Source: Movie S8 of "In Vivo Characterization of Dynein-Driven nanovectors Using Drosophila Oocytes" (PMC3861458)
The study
The authors inject 100 nm fluorescent polystyrene beads (fluospheres, FS), coated through a PEG spacer with short peptides, into living Drosophila oocytes and film where the beads go. The peptides are based on binding motifs for LC8, a dynein light chain. In these oocytes microtubule minus ends are concentrated near the oocyte nucleus, towards the anterior.

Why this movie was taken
It is a competition test. Both panels show beads carrying the peptide WT(Y-2), designed to bind LC8. Left: the oocyte also expresses WT(Y-2) fused to GFP. Right: it expresses Mut2(G0) fused to GFP, a peptide with a Q-to-G change in the core motif, predicted to bind LC8 weakly. Both transgenes are driven by mat-tub-Gal4. Green is the GFP-tagged peptide; red to yellow is taken to be the beads (colours are not stated for this movie). The paper's figures have posterior to the right and dorsal up, probably also here. One image every 5 min; printed clock 00:30 to 01:30 (hh:mm), starting about 30 min after injection. Scale bars 25 µm.

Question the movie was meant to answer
Does the free GFP-tagged peptide in the oocyte affect where the beads are found over time, and does this depend on which peptide is expressed?

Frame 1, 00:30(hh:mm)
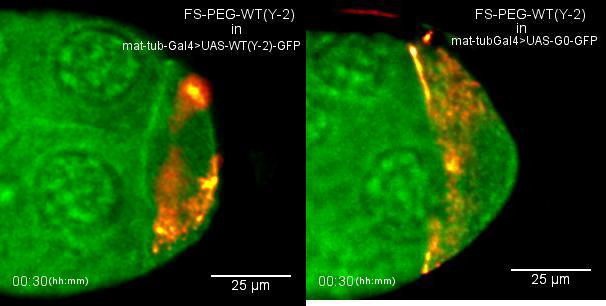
Each panel shows a Drosophila egg chamber, in which large nurse cells with polyploid nuclei supply a smaller oocyte at the posterior end. Dynein walks toward microtubule minus ends, which in these oocytes are concentrated anteriorly near the nucleus, so beads that recruit the motor through LC8 should collect there. LC8 is a dimer whose two grooves bind short peptide motifs (PMC10155966). Free WT(Y-2)-GFP could occupy those grooves and leave fewer for the bead-borne peptide, whereas Mut2(G0)-GFP should compete poorly. GFP fills the cytoplasm of nurse cells and oocyte in both chambers, so competitor is present where the beads are.

Thirty minutes after injection, the two oocytes already differ. With WT(Y-2)-GFP, beads lie in separate masses: one at the dorsal end, a diffuse patch inside, and bright clumps along the ventral and posterior cortex. Clumps touch the nurse-cell border only at its ventral corner. With Mut2(G0)-GFP, beads edge the dorsal part of that border as a bright line about 25 µm long, form a shorter, broken line ventrally, and spread through the anterior half, leaving the posterior cap nearly free.

This fits competition, but one frame cannot show transport. A bead deposit outside the Mut2(G0) oocyte, beside its dorsal-anterior corner, probably marks the injection wound, so beads may have entered close to the dorsal line. The WT(Y-2) oocyte is also somewhat smaller in this plane, so stage and microtubules may differ.

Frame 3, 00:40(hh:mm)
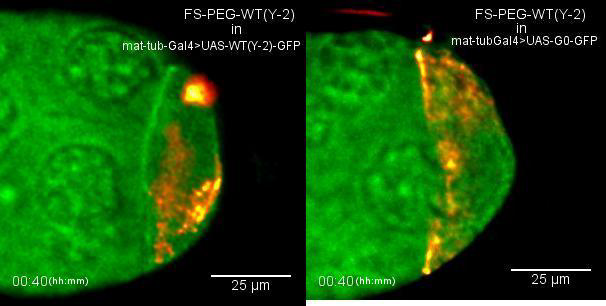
Where WT(Y-2)-GFP is present, the beads shift within the oocyte without building up along the nurse-cell border. The dorsal mass loses the tail reaching inward and becomes a compact, bright ball within five minutes, then barely changes. It may be aggregated beads, or beads gathered by dynein that still escapes competition. The diffuse interior patch stretches dorsally. Beads already lying at the ventral corner of the border condense into a bright clump at 00:35, then loosen into a dim string of spots by 00:40, so contact with the border does not hold them firmly. Such reshaping without a steady direction suggests the slow, uncoordinated cytoplasmic movement known at stages 8–10A (PMC2034408), or changing focus, rather than sustained transport. The posterior-ventral clumps are still at the cortex, perhaps stuck there.

With Mut2(G0)-GFP, beads keep their anterior bias. At the ventral end of the border the broken line becomes continuous, its brightest stretch growing from about 4 to 12 µm, while the dorsal line shortens from about 25 to 19 µm and the posterior cap stays nearly free. This is consistent with dynein holding beads near anterior minus ends, but most of the pattern already existed at 00:30, so new anterior delivery is modest at best.

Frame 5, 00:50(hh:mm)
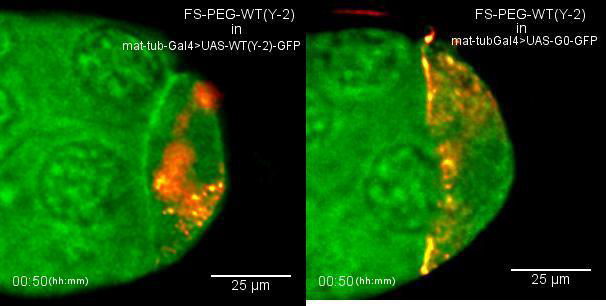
With WT(Y-2)-GFP, the oocyte's beads leave the ventral corner of the nurse-cell border, as expected if few of them are firmly held by dynein. The string of beads there falls to a few dim spots by 00:50, although oocyte cytoplasm still fills that corner, so the beads and not the whole oocyte left the focal plane or moved. The dorsal ball dims, mostly between 00:45 and 00:50, as a thin bead stream comes to join it to the interior patch, which grows denser. The posterior-ventral clumps break into smaller spots spread inward from the cortex, so they are not firmly trapped. Slow cytoplasmic flow could do all this, though the nearby nurse-cell nucleus changes outline too, so some of the dimming may be a focus shift.

With Mut2(G0)-GFP, beads stay anterior. The ventral line holds at about 12 µm, at the same kind of corner that empties with WT(Y-2)-GFP. The dorsal line breaks up at 00:45 and is continuous again by 00:50, and the posterior cap stays nearly clear. This suggests continued retention by dynein that the weak peptide leaves available, rather than visible new delivery.

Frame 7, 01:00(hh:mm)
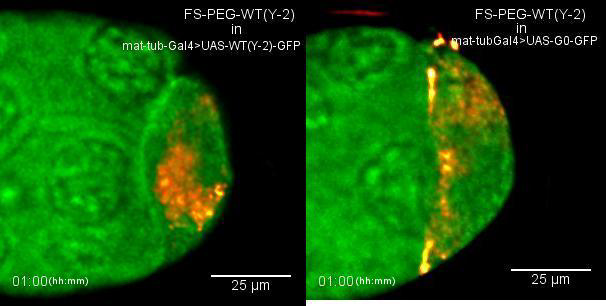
Where WT(Y-2)-GFP is present, the oocyte's beads come to lie in one interior mass and still do not line the nurse-cell border, as expected if free peptide occupies the LC8 sites they need. The dorsal ball fades through 00:55 to a faint remnant, while the interior patch and posterior-ventral spots merge into a grainy mass in the ventral half. The mass gains little signal as the ball fades, and bead signal in this oocyte falls by about 15%, so many of the ball's beads probably left the focal plane rather than joining the mass. The changing oocyte outline and nurse-cell membranes by 01:00 agree with that. Slow flow may still have moved some of them inward.

With Mut2(G0)-GFP, beads stay gathered along the border. The dorsal line shortens from about 21 to 14 µm and brightens after 00:55, mid-border beads form a slightly more continuous band, and the ventral line persists. Haze remains dorsally, but the posterior cap stays nearly clear. Dynein is probably still retaining beads near minus ends, although the shrinking dorsal line gives no sign of net delivery there and focus drift could contribute.

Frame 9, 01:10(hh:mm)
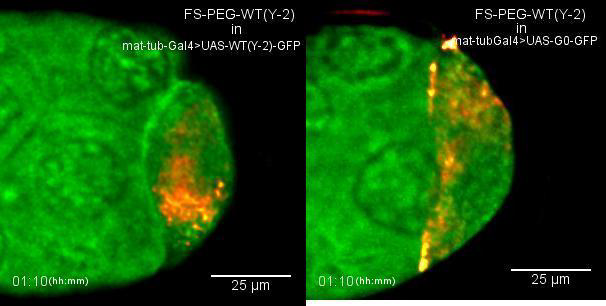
With WT(Y-2)-GFP present, the oocyte's beads redistribute ventrally rather than toward the nurse-cell border. The densest part of the mass shifts ventrally by 01:05 and then thins on its dorsal side, single spots spread into the previously clear ventral tip, and the dorsal remnant fades to haze by 01:10. A few bright clumps persist at the posterior cortex. Beads at the mass's anterior edge come close to the border but form no line, so contact alone does not seem to hold them there. Slow cytoplasmic flow is probably moving them, perhaps with some focus change.

With Mut2(G0)-GFP, beads stay anchored at both ends of the border, and the ventral line remains strong. The dorsal line, however, thins into a row of spots, the mid-border band loosens, and bright bead spots appear along the dorsal cortex. Such spots need not have escaped dynein, because minus ends also anchor at the lateral cortex and are excluded only from the posterior (PMC4943857). Retention by dynein still fits, but a nearby nurse-cell nucleus comes into sharper outline, so focus may explain part of this.

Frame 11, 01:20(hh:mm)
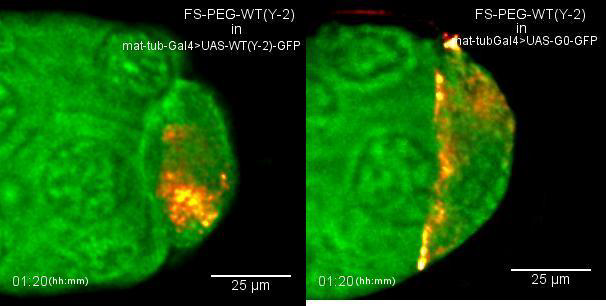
With Mut2(G0)-GFP present, the oocyte's beads now line nearly the whole nurse-cell border. The dorsal spots first consolidate into a short bright streak by 01:15, with a gap below it. By 01:20 the gap fills, and the mid-border beads draw into a narrower, brighter band that joins the ventral line. Bead signal within about 4 µm of the mid-border rises by roughly a fifth over these ten minutes, as expected if dynein is still delivering or holding beads near anterior minus ends. The haze farther back shows no lasting matching loss, however, so the source of these beads is unclear. A dorsal cloud remains and the posterior cap stays almost clear.

With WT(Y-2)-GFP, beads condense away from the border. The ventral mass becomes brighter and coarser, mostly by 01:15, and the ventral tip loses most of its scattered spots. A separate patch sharpens dorsally by 01:20. Clumping and slow flow probably explain this better than anterior transport. Nurse-cell nuclei change outline in both chambers, so focus drift may contribute, but the opposite bead patterns still fit competition for LC8.

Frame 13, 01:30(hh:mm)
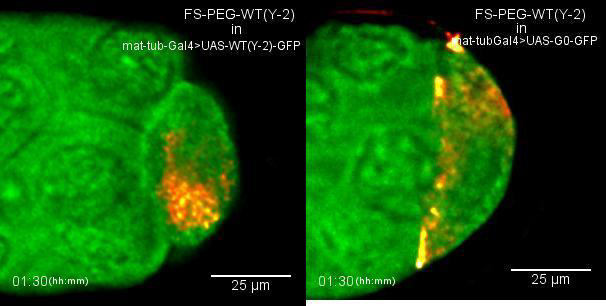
With Mut2(G0)-GFP, the oocyte's beads stay held at both ends of the nurse-cell border, but the lining between them breaks up. By 01:25 the dorsal streak thins to spots and the mid-border band loosens, while the ventral line extends to about 20 µm. By 01:30 the dorsal beads condense again into a short, bright streak, and the upper part of the ventral line breaks into spots, leaving a continuous stretch about 12 µm long. The near-complete lining at 01:20 was therefore temporary and is weak evidence for continuing delivery; stable retention, probably by dynein, fits better, above all at the ventral corner. Beads also brighten along the posterior-dorsal cortex. Minus ends anchor at the lateral cortex but not at the posterior (PMC4943857), so dynein, flow or cortical trapping could hold them there.

With WT(Y-2)-GFP, beads remain in the ventral interior mass, now more evenly grainy, while the dorsal patch fades to a thin trail. No border line has formed in an hour. This contrast supports LC8 competition, but it existed at 00:30, and one pair of differently shaped oocytes, with focus drifting, cannot prove it.

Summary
Dynein carries cargo toward microtubule minus ends, which in these oocytes lie mainly anteriorly, near the nucleus. Beads bearing WT(Y-2) are designed to engage the motor through LC8; free peptide with the same motif could occupy LC8's grooves, whereas Mut2(G0) should do so poorly.

With Mut2(G0)-GFP, beads already edged parts of the nurse-cell border at 00:30. The ventral line became continuous by 00:40, lasted to 01:30 and was longest at 01:25. The dorsal line flickered but shortened overall, from about 25 to 9 µm. Beads lined nearly the whole border only at 01:20, so the border shows no steady accumulation. The posterior cap stayed almost clear, but a dorsal cloud remained.

With WT(Y-2)-GFP, beads began in separate masses. Those touching the ventral corner of the border were almost gone by 00:50. The dorsal ball faded between 00:45 and 01:00, while interior and posterior-ventral beads merged. This mass shifted ventrally, coarsened by 01:20 and remained away from most of the border. Slow flow and clumping probably explain this better than directed transport, although beads also left the focal plane.

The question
The movie answers partly. Bead position does differ with the expressed peptide: beads line the border with Mut2(G0)-GFP, most completely at 01:20, but never form such a line with WT(Y-2)-GFP, as 00:50, 01:00 and 01:30 show. That is the result expected if free WT(Y-2) competes for LC8 and Mut2(G0) does not. In the study's companion movie of these beads without any GFP peptide (Movie S4), beads edge the anterior border from the first frame, at 00:05, and later the dorsal cortex, much as with Mut2(G0)-GFP. Uncoated beads (Movie S1) stay in shifting interior patches, more as with WT(Y-2)-GFP.

The contrast existed at 00:30, however, so the frames show its persistence better than its origin. There is one oocyte per condition, of different size and perhaps stage, with drifting focus. A bead deposit outside the Mut2(G0) oocyte suggests injection near its dorsal-anterior corner, which could favour the dorsal line. Neither oocyte nucleus can be identified, and LC8 binding and dynein are not imaged. LC8 is also a hub with many partners, including dynein's own intermediate chain (PMC6607443), so free WT(Y-2) might disturb more than the bead's link to LC8.

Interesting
First, with Mut2(G0)-GFP, beads persist best where the nurse-cell border meets the ventral cortex, while the middle and the dorsal line fluctuate; with WT(Y-2)-GFP the equivalent corner empties within 20 minutes. Minus ends or anchors may be richer at such corners. The pattern is clear in these two oocytes, but the cause is a guess. Imaging beads with a minus-end marker in three dimensions, then depolymerizing microtubules, would test it.

Second, with WT(Y-2)-GFP, the compact dorsal ball is nearly gone by 01:00, yet the interior mass gains little signal as it fades. Leaving focus is therefore at least part of the answer, though an injected deposit may also be dispersing. Fast z-stacks with uncoated control beads would separate these.

Third, WT(Y-2)-GFP is about 1.4 to 1.6 times brighter along the nurse-cell border than in the nearby nurse-cell cytoplasm, where there is almost no bead signal to cause it. No comparable line shows with Mut2(G0)-GFP where beads leave the border visible. Peptide bound to LC8 may collect there, but membrane geometry could mislead; confidence is low. Comparing GFP-only and both peptide lines without beads, beside a membrane marker, would help.

